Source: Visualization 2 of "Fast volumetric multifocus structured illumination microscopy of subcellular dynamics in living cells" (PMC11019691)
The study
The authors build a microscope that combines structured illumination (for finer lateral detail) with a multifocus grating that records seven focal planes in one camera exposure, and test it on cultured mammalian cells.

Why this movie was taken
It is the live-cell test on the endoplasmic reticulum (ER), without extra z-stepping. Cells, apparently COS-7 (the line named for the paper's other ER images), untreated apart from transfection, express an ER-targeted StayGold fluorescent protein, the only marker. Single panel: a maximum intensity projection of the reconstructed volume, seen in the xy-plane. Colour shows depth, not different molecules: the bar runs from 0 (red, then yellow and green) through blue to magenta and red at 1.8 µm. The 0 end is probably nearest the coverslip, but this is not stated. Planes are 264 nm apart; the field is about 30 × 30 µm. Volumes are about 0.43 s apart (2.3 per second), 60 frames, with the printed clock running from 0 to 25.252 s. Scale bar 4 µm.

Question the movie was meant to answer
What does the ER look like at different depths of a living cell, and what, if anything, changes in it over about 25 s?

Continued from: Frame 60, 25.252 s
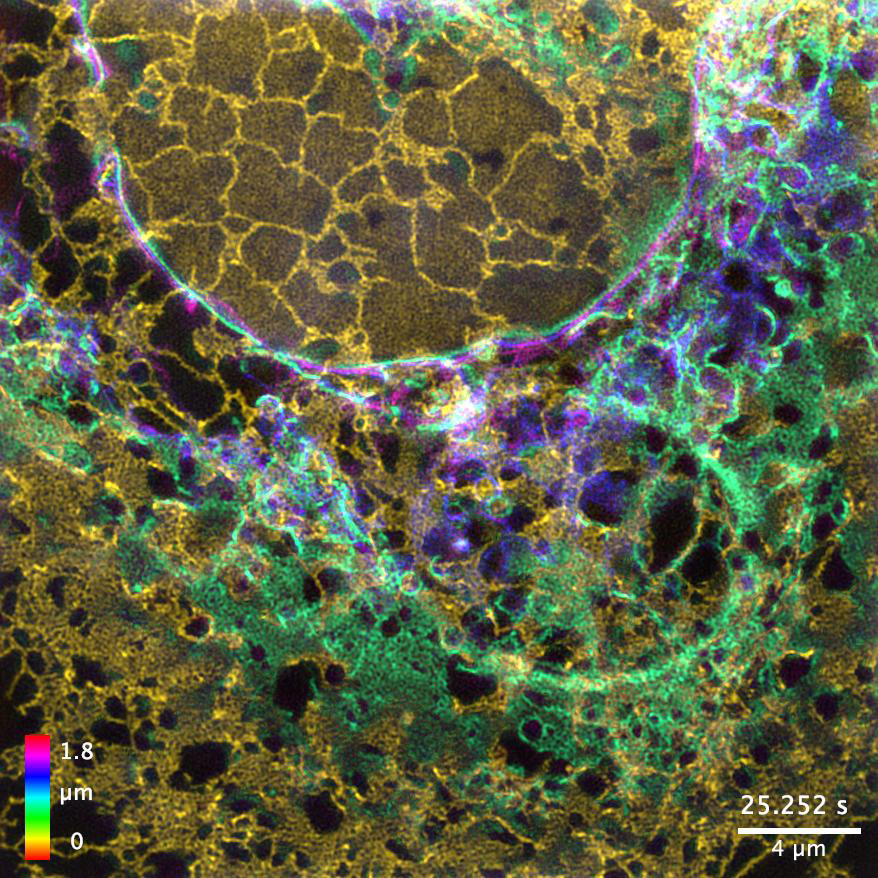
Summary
The ER is a continuous membrane system whose sheets and tubules share space with other organelles and change shape quickly. Here it forms an open polygonal network near depth 0 beneath the nucleus, stacks through several levels beside it, and thins farther out into a dense, mostly low layer.

Over 25 s the thick perinuclear ER remodels piecemeal. In a large cavity, fine strands have become one straight tubule by 3.0 s, a low strand comes to run beside it by 5.6 s, and a small polygon next to them shrinks and is closed by 19.3 s; the paired strands then look like one tubule, which bows late. Membrane tension closes such loops in other COS-7 cells [PMC11494354] and probably does so here. The curved band around the cavity persists and broadens slightly, while spaces along its inner edge open and partly refill. Membrane sharpens into rings around small bodies at 13.7 s. A branch toward the band forms at about 16.3 s and survives, while a straight strand beside the nucleus breaks up by 25.3 s.

Beneath the nucleus, most junctions hold as edges bend. The envelope keeps its outline. Tension, sliding along microtubules and pushing by organelles are probable drivers, but none is measured or labelled.

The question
The movie answers this partly. Depth organisation is clear from 0.000 s onward: a sparse tubular network lies lowest under the nucleus, sheets and tangled tubules occupy middle and higher levels beside it, and the envelope spans several levels. Change is also clear: comparing 0.000, 5.564, 13.696, 19.260 and 25.252 s shows local, often reversible perinuclear remodelling around a more stable basal network and nuclear envelope. Across nearly the whole recording, the ER pattern correlates with itself at about 0.5 beneath the nucleus but only about 0.2 beside it.

The mechanism is not answered. The projection favours the brightest level, so crossings can resemble junctions and uncovered membrane can resemble new membrane. Low-level signal falls by about 15% and mid-level signal rises by about 20% across the field, mostly after 16 s, so slow shifts in depth are probably focus or brightness changes. Fusion, microtubules and organelle identities are not shown, and this is one untreated cell.

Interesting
1. The ER beneath the nucleus keeps most junctions while the perinuclear ER rearranges. The flat outer layer, also low, keeps less of its pattern (about 0.3), so lying low is probably not enough; nuclear compression or anchoring could stabilise the network. Its finer mesh would also lose correlation sooner. I am confident of the difference, not the cause. Tracking junctions before and after flattening or softening the nucleus, with microtubules labelled, would test this.

2. The curved band keeps its overall arc from 0 to 25 s although its inner edge fluctuates. It could follow a large organelle cluster or a cytoskeletal arc. I am fairly sure it persists and unsure what holds it. Labelling Golgi, lysosomes, mitochondria and microtubules, then depolymerising microtubules, would help.

3. On the flank opposite the stacked ER, the envelope's bright outline is interrupted at one place, with a hooked end below the gap, in every frame shown. This could be a stable fold or indentation, or bright low ER masking the envelope. My confidence in a fold is low. Individual planes with lamin and inner-membrane markers would distinguish these.

